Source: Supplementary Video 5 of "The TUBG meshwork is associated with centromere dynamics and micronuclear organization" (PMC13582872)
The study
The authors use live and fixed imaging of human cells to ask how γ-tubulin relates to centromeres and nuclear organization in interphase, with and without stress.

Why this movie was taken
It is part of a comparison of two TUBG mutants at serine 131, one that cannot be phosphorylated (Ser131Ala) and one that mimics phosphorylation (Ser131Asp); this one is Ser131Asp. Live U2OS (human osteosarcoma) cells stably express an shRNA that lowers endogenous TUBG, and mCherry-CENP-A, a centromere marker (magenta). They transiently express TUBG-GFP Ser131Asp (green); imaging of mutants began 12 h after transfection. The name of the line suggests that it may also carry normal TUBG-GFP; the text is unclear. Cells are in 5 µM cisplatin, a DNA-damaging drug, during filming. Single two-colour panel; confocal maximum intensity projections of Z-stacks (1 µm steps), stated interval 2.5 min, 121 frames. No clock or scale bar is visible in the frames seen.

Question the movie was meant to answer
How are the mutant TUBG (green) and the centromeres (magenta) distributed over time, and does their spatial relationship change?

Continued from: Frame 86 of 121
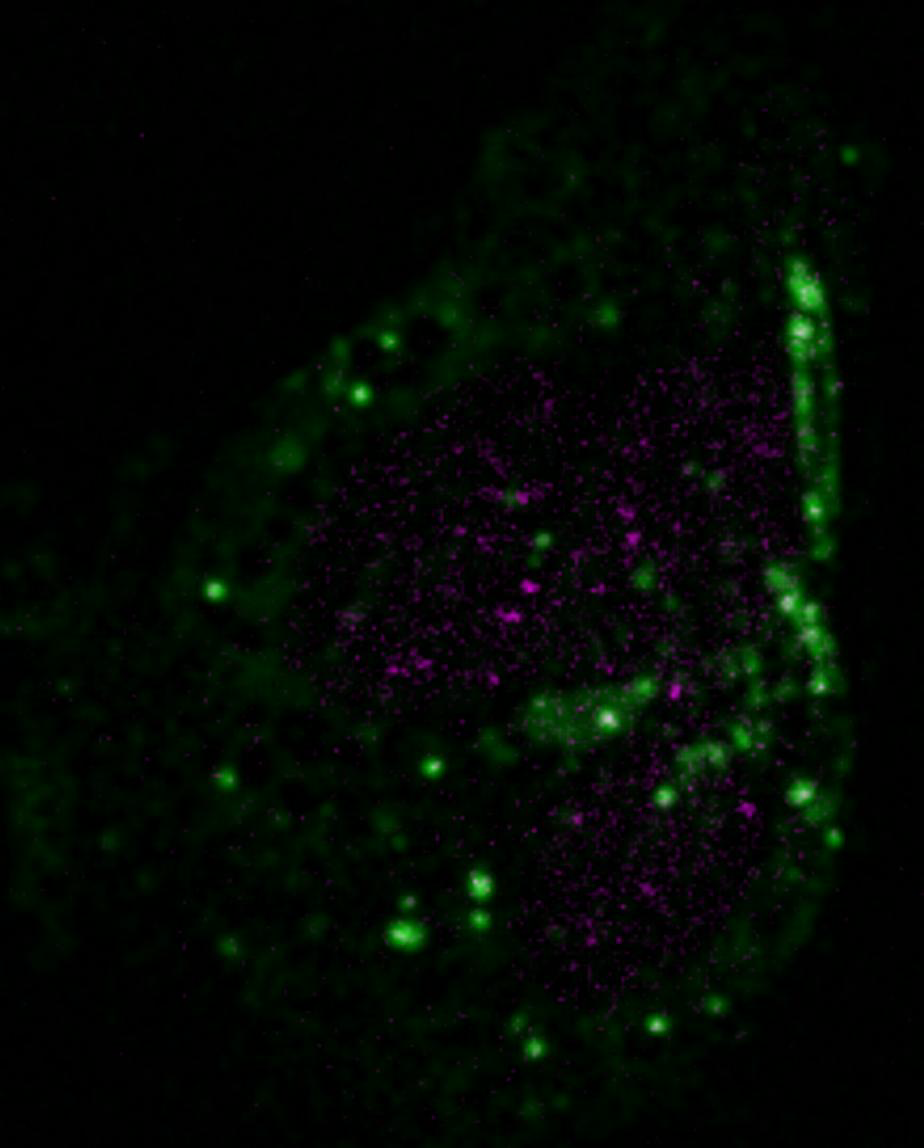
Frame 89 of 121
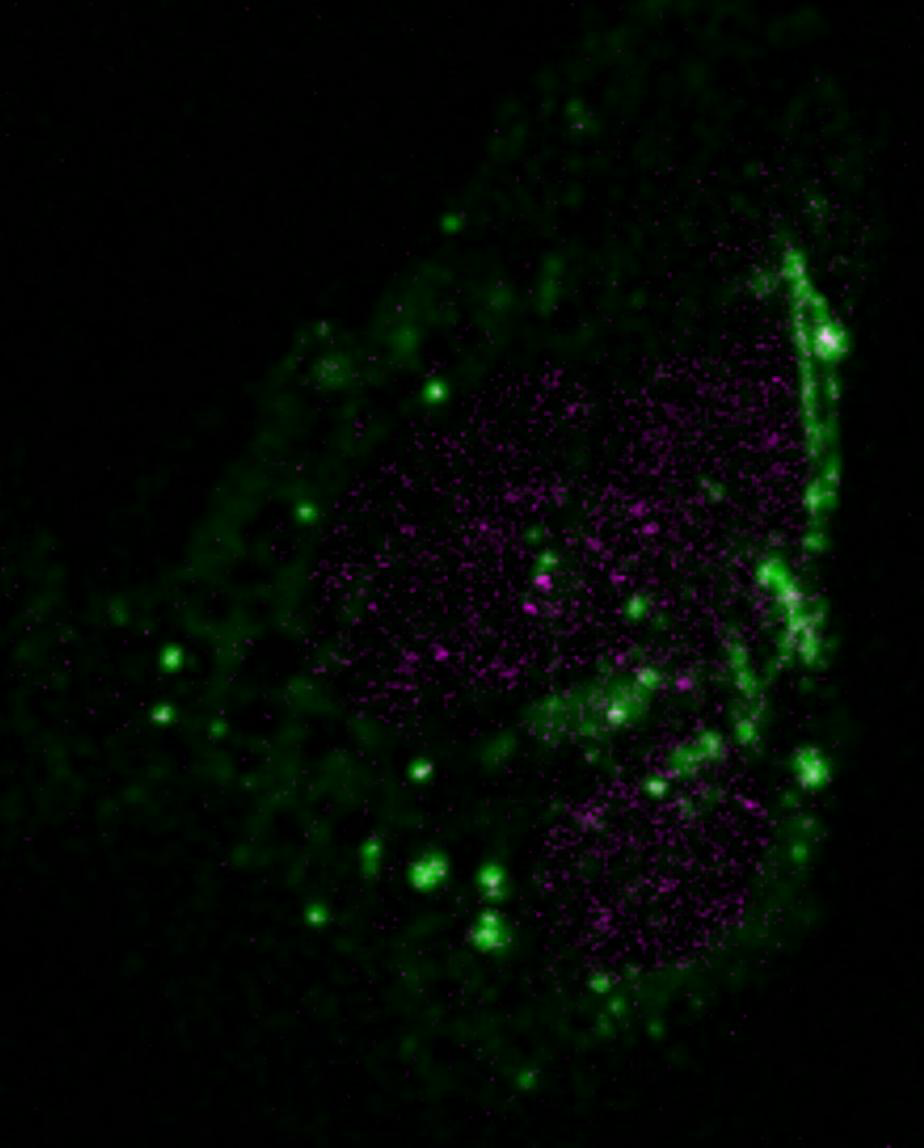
TUBG-GFP Ser131Asp keeps rearranging in the cytoplasm while the interphase centromeres mostly shift with the nucleus. The lateral strands draw together at their upper end into a narrow wedge, and the two foci there give way to one bright focus on the outer strand. Below, the loose patches between the strands and the neck sharpen by frames 88 to 89 into a short beaded chain and a compact bar at the lobe's edge. Assembly along a cytoskeletal bundle or a folding membrane could produce either.

In the indentation pool, the dominant and end foci hold their spacing as the surrounding haze fades unevenly, so the foci appear more stable than the diffuse protein. The end focus also keeps its distance from the neck CENP-A focus.

Over the main nuclear body, a small TUBG focus closes abruptly on a CENP-A focus at frame 89, roughly halving the gap without overlapping. A single close frame does not show binding, and earlier approaches proved transient.

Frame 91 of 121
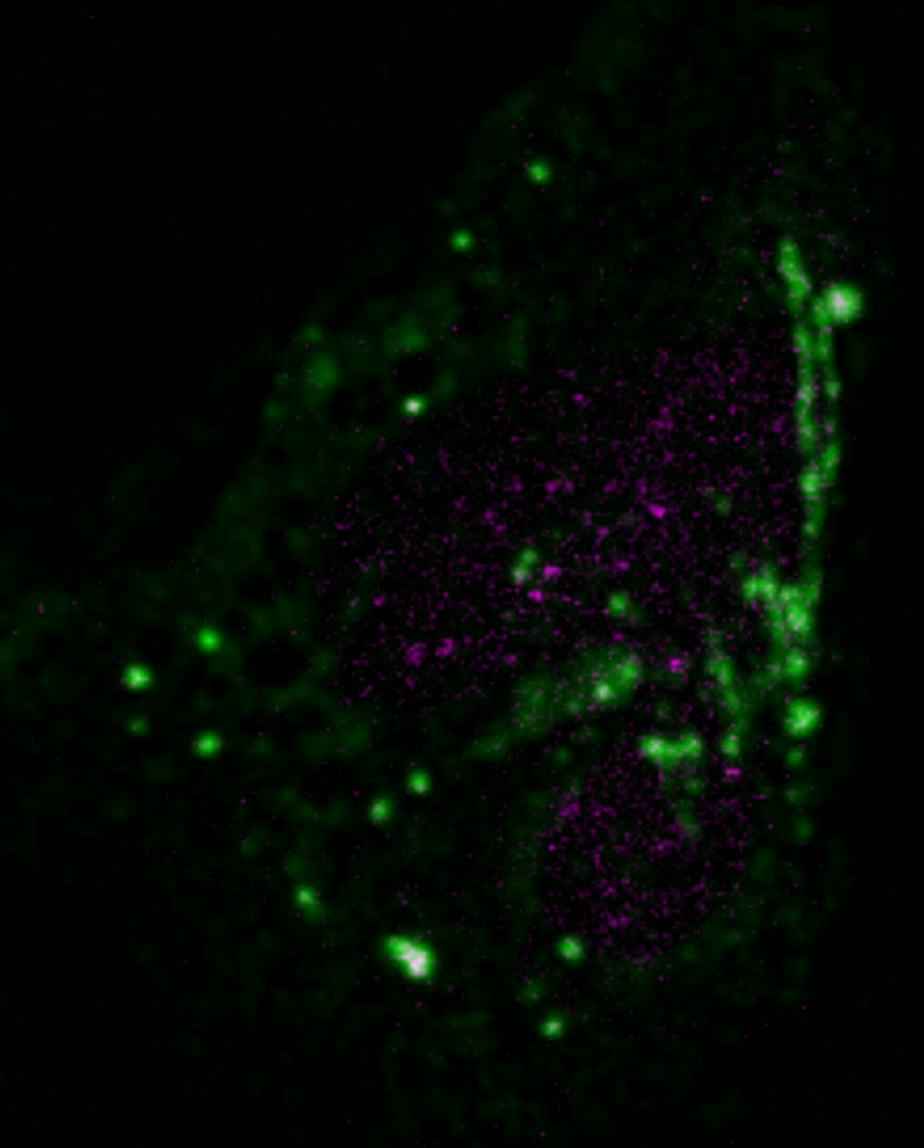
TUBG-GFP Ser131Asp foci are clustering in the cytoplasm. Three compact foci beside the lobe at frame 89 are replaced by one larger, brighter body at frame 90, which lies farther from the nucleus and is elongated, with two parts, by frame 91. Such rapid gathering suits vesicles or assemblies transported together, although fusion is unproven. This extranuclear body carries strong mCherry-channel signal, while foci of comparable TUBG brightness can carry several times less. Simple bleed-through would scale with TUBG, so autofluorescent vesicles, or compartments that take up both proteins, are likelier.

At the lobe's edge, a separate focus joins the bar, which then pivots and shortens. The lateral strands extend down to meet the beaded chain, while the bright focus edges off the outer strand, so it was probably not a fixed part of it.

Over the main nuclear body, the TUBG focus that had approached CENP-A shifts sideways while that centromere and its neighbour move together the opposite way. This independent motion again argues against stable attachment.

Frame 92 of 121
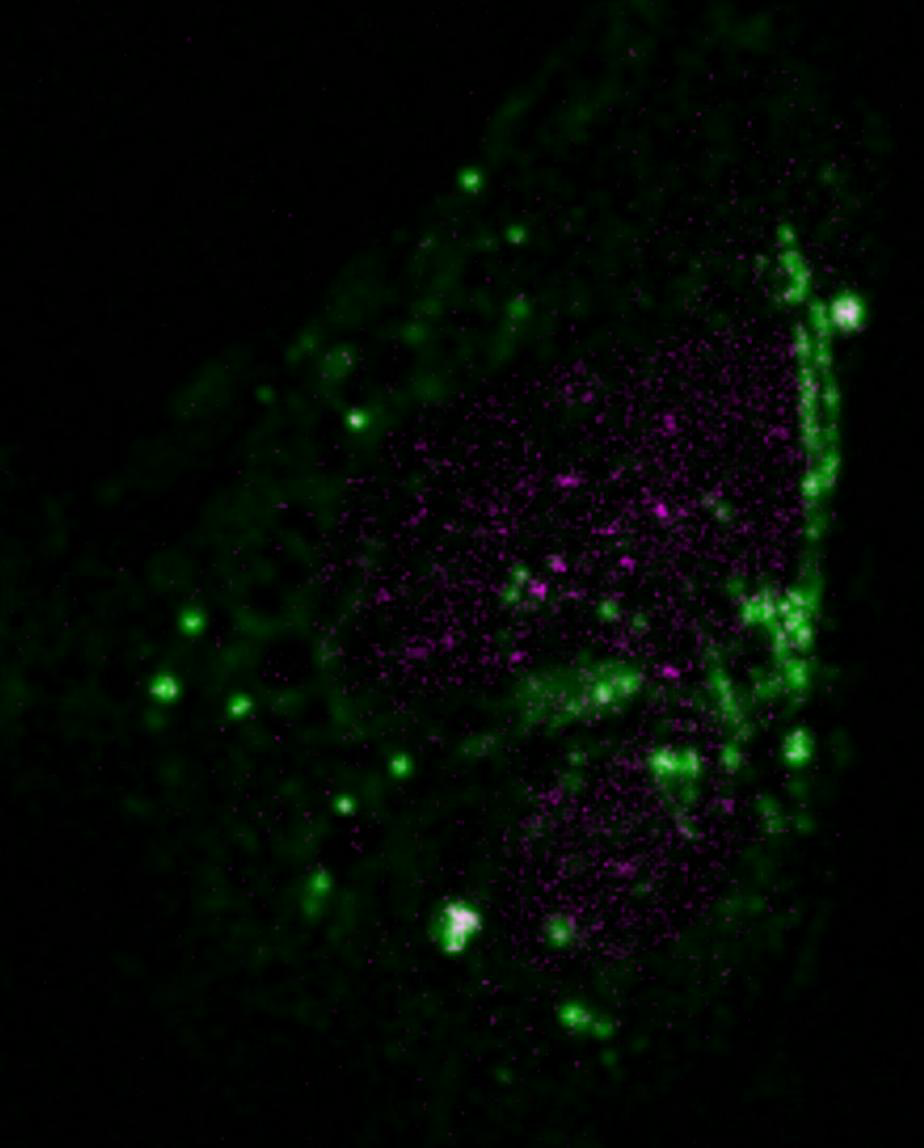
TUBG-GFP Ser131Asp again shows mobile foci beside a steadier perinuclear pool. The large cytoplasmic body that gathered at frame 90 moves back toward the lobe within one interval and becomes more compact and irregular. Having first moved away from the nucleus, it has no fixed direction, which suits back-and-forth transport or cytoplasmic flow. It stays together as it travels, so its parts are probably attached or fused. Its mCherry signal is concentrated on one side, consistent with a mixed vesicle or lysosome-like compartment, though movement between channel exposures could also offset the two signals.

Over the main nuclear body, the small TUBG focus dims and moves away from one CENP-A focus toward its neighbour, while the two centromeres roughly keep their spacing. This exchange of nearest neighbour further weakens the case for stable attachment.

The lateral strands and the indentation pool largely persist, and the pool's end focus keeps its distance from the neck centromere.

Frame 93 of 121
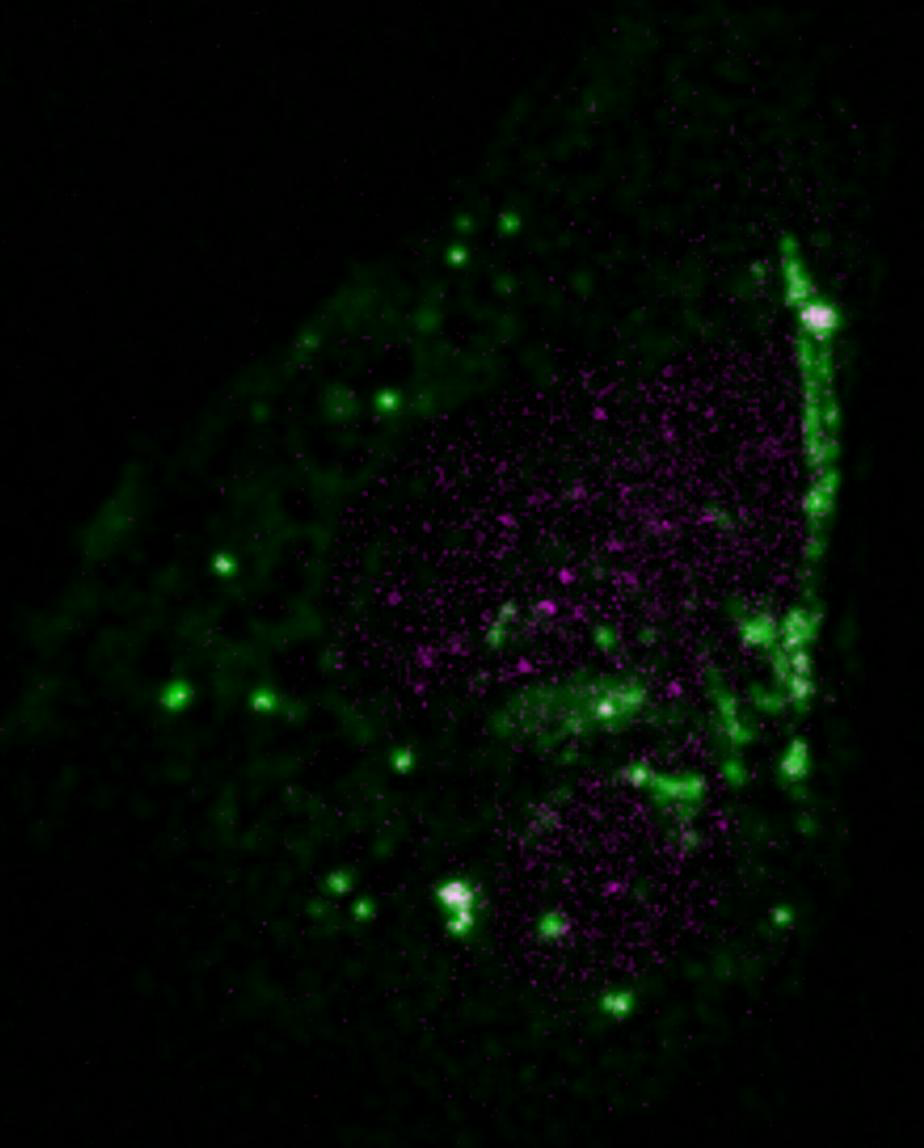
TUBG-GFP Ser131Asp foci continue to join and leave larger cytoplasmic structures. The bright focus that had drifted off the lateral strands returns within one interval and overlaps them, so its association looks reversible, as for cargo sharing a track, though projection could mimic contact. The strands also pack closer together. The large body beside the lobe elongates into two unequal but touching parts, suggesting clustered or tethered compartments more than complete fusion. Both it and the strand focus carry strong mCherry-channel signal outside the nucleus, where centromeres are not expected. At the lobe's edge, a focus now adjoins the bar on its neck side.

The nuclear body and lobe shift together, carrying centromeres and the indentation pool; the pool's end focus keeps its spacing from the neck CENP-A focus. Over the main body, the paired TUBG foci move farther than the two neighbouring centromeres and in a different direction, widening the gap. That approach, too, was transient.

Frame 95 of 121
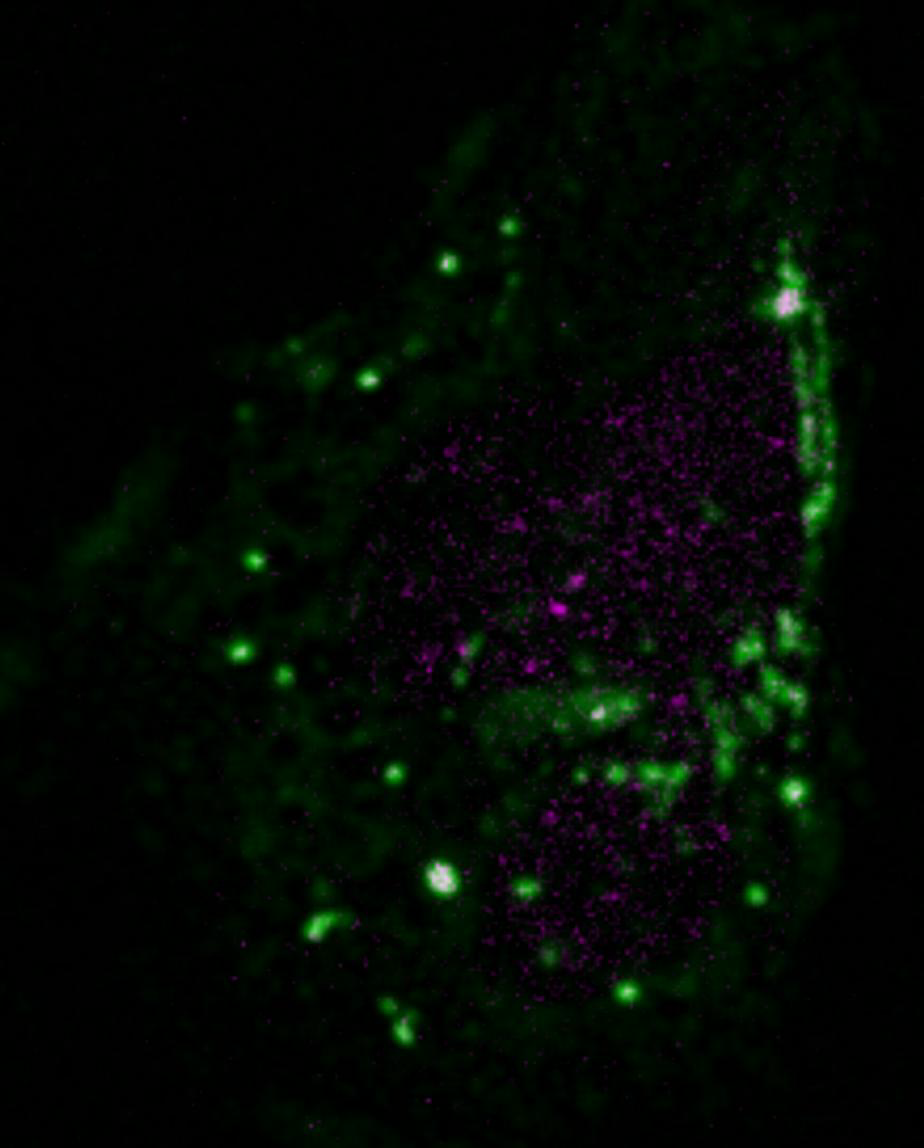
TUBG-GFP Ser131Asp structures keep reorganizing in the cytoplasm, some compacting while others come apart. The two-part body beside the lobe becomes one rounded body at frame 94 and stays so at 95. This makes fusion more plausible than at frame 93, although one part could simply lie over the other. In contrast, the chain below the lateral strands loosens into separate foci, and the bar at the lobe's edge gains a short row of foci extending along the edge. The bright strand focus crosses from the outer to the inner side as the strands separate, so it is not fixed to one of them. Foci on the cell's left side also move toward the nucleus.

Over the main body, the paired TUBG foci leave one centromere pair and come against another CENP-A focus at frames 94 and 95. Having changed neighbours, they are probably passing across the nucleus in projection. The pool's end focus keeps its spacing from the neck centromere, still their steadiest neighbour relationship.

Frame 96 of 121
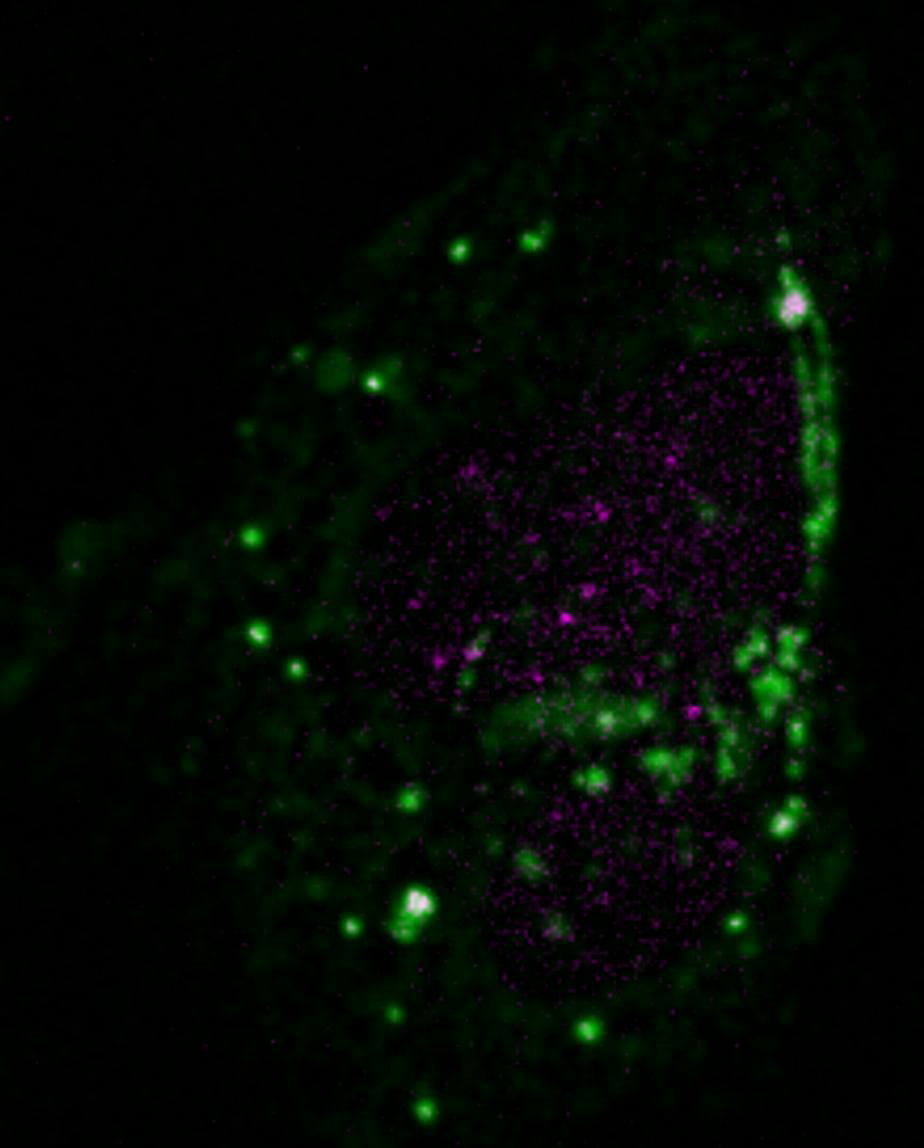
TUBG-GFP Ser131Asp clusters are still exchanging parts in the cytoplasm. The rounded body beside the lobe is two-part again: one part carries strong mCherry-channel signal and the other almost none. Either its components separated or a nearby focus joined it, so the fusion that seemed more plausible at frame 95 is now in doubt. At the lobe's edge, the short row of foci gathers into one compact cluster beside the bar, while part of the loosened chain below the lateral strands draws back together.

Over the main nuclear body, one of the paired TUBG foci now partly overlaps its latest CENP-A neighbour. It has stayed beside that centromere for three frames, moving roughly with it as the nucleus shifts. A longer encounter is possible, but superposition is not excluded. By contrast, two faint TUBG foci over the lobe move together toward the neck while the lobe's chromatin hardly follows, suggesting transport or flow outside the nucleus. The pool's end focus and the neck centromere also shift together, remaining separate neighbours.

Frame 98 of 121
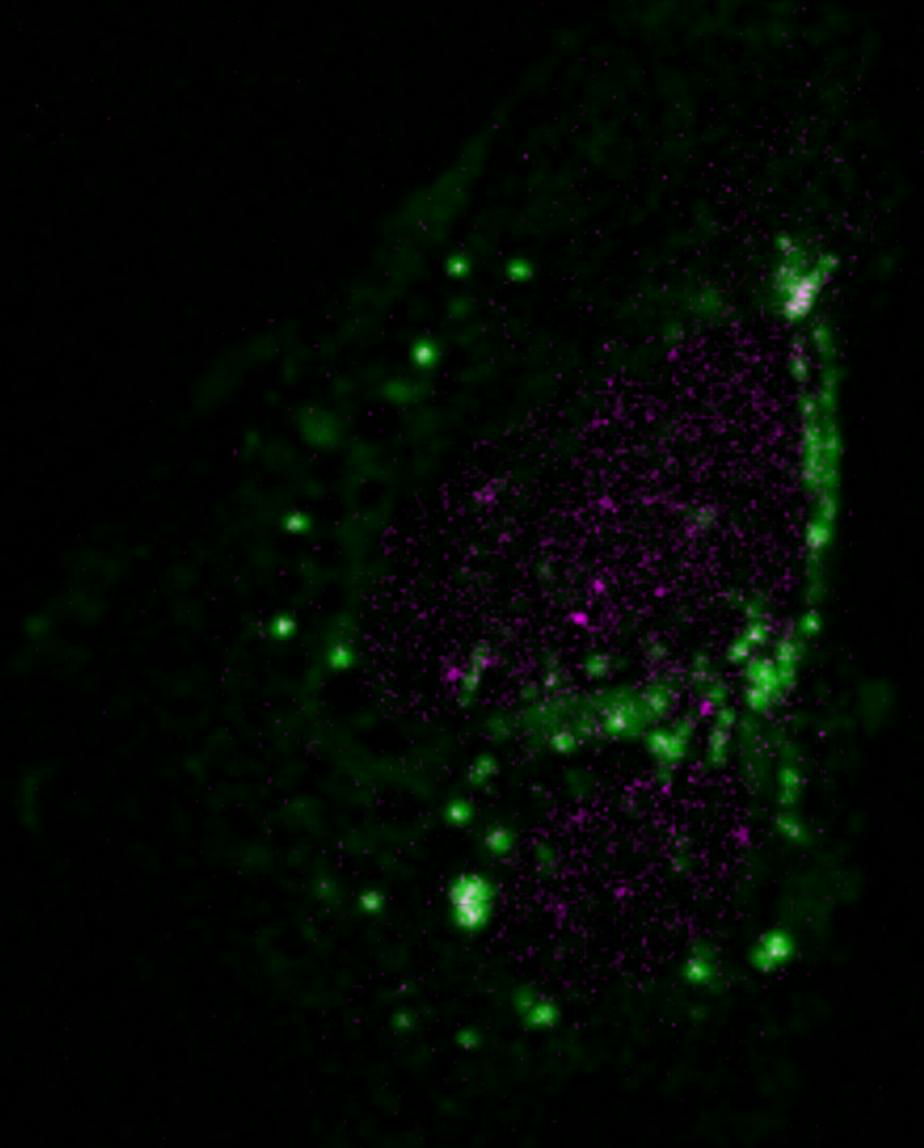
TUBG-GFP Ser131Asp foci in the cytoplasm are crowding toward the indentation and lobe faster than the nucleus shifts. The large two-part body moves close to the lobe by frame 97, then slows. Its mCherry signal, confined to one part at 96, spreads along most of the body by 98. Content mixing could do this, but so could rotation. The compact cluster at the lobe's edge crosses to the indentation pool, and the faint foci over the lobe probably reach or pass its outer edge.

The bright focus atop the lateral strands does the reverse: it splays into a branched cluster at frame 98 and pulls away from the strand ends, so that association is reversible too.

Over the main body, the paired TUBG foci form a short streak between two CENP-A foci. Having stayed nearby since frame 94, they outlast earlier passing encounters there, although the partial overlap eases as chromatin shifts sideways more than they do. This is prolonged proximity, without proof of attachment.

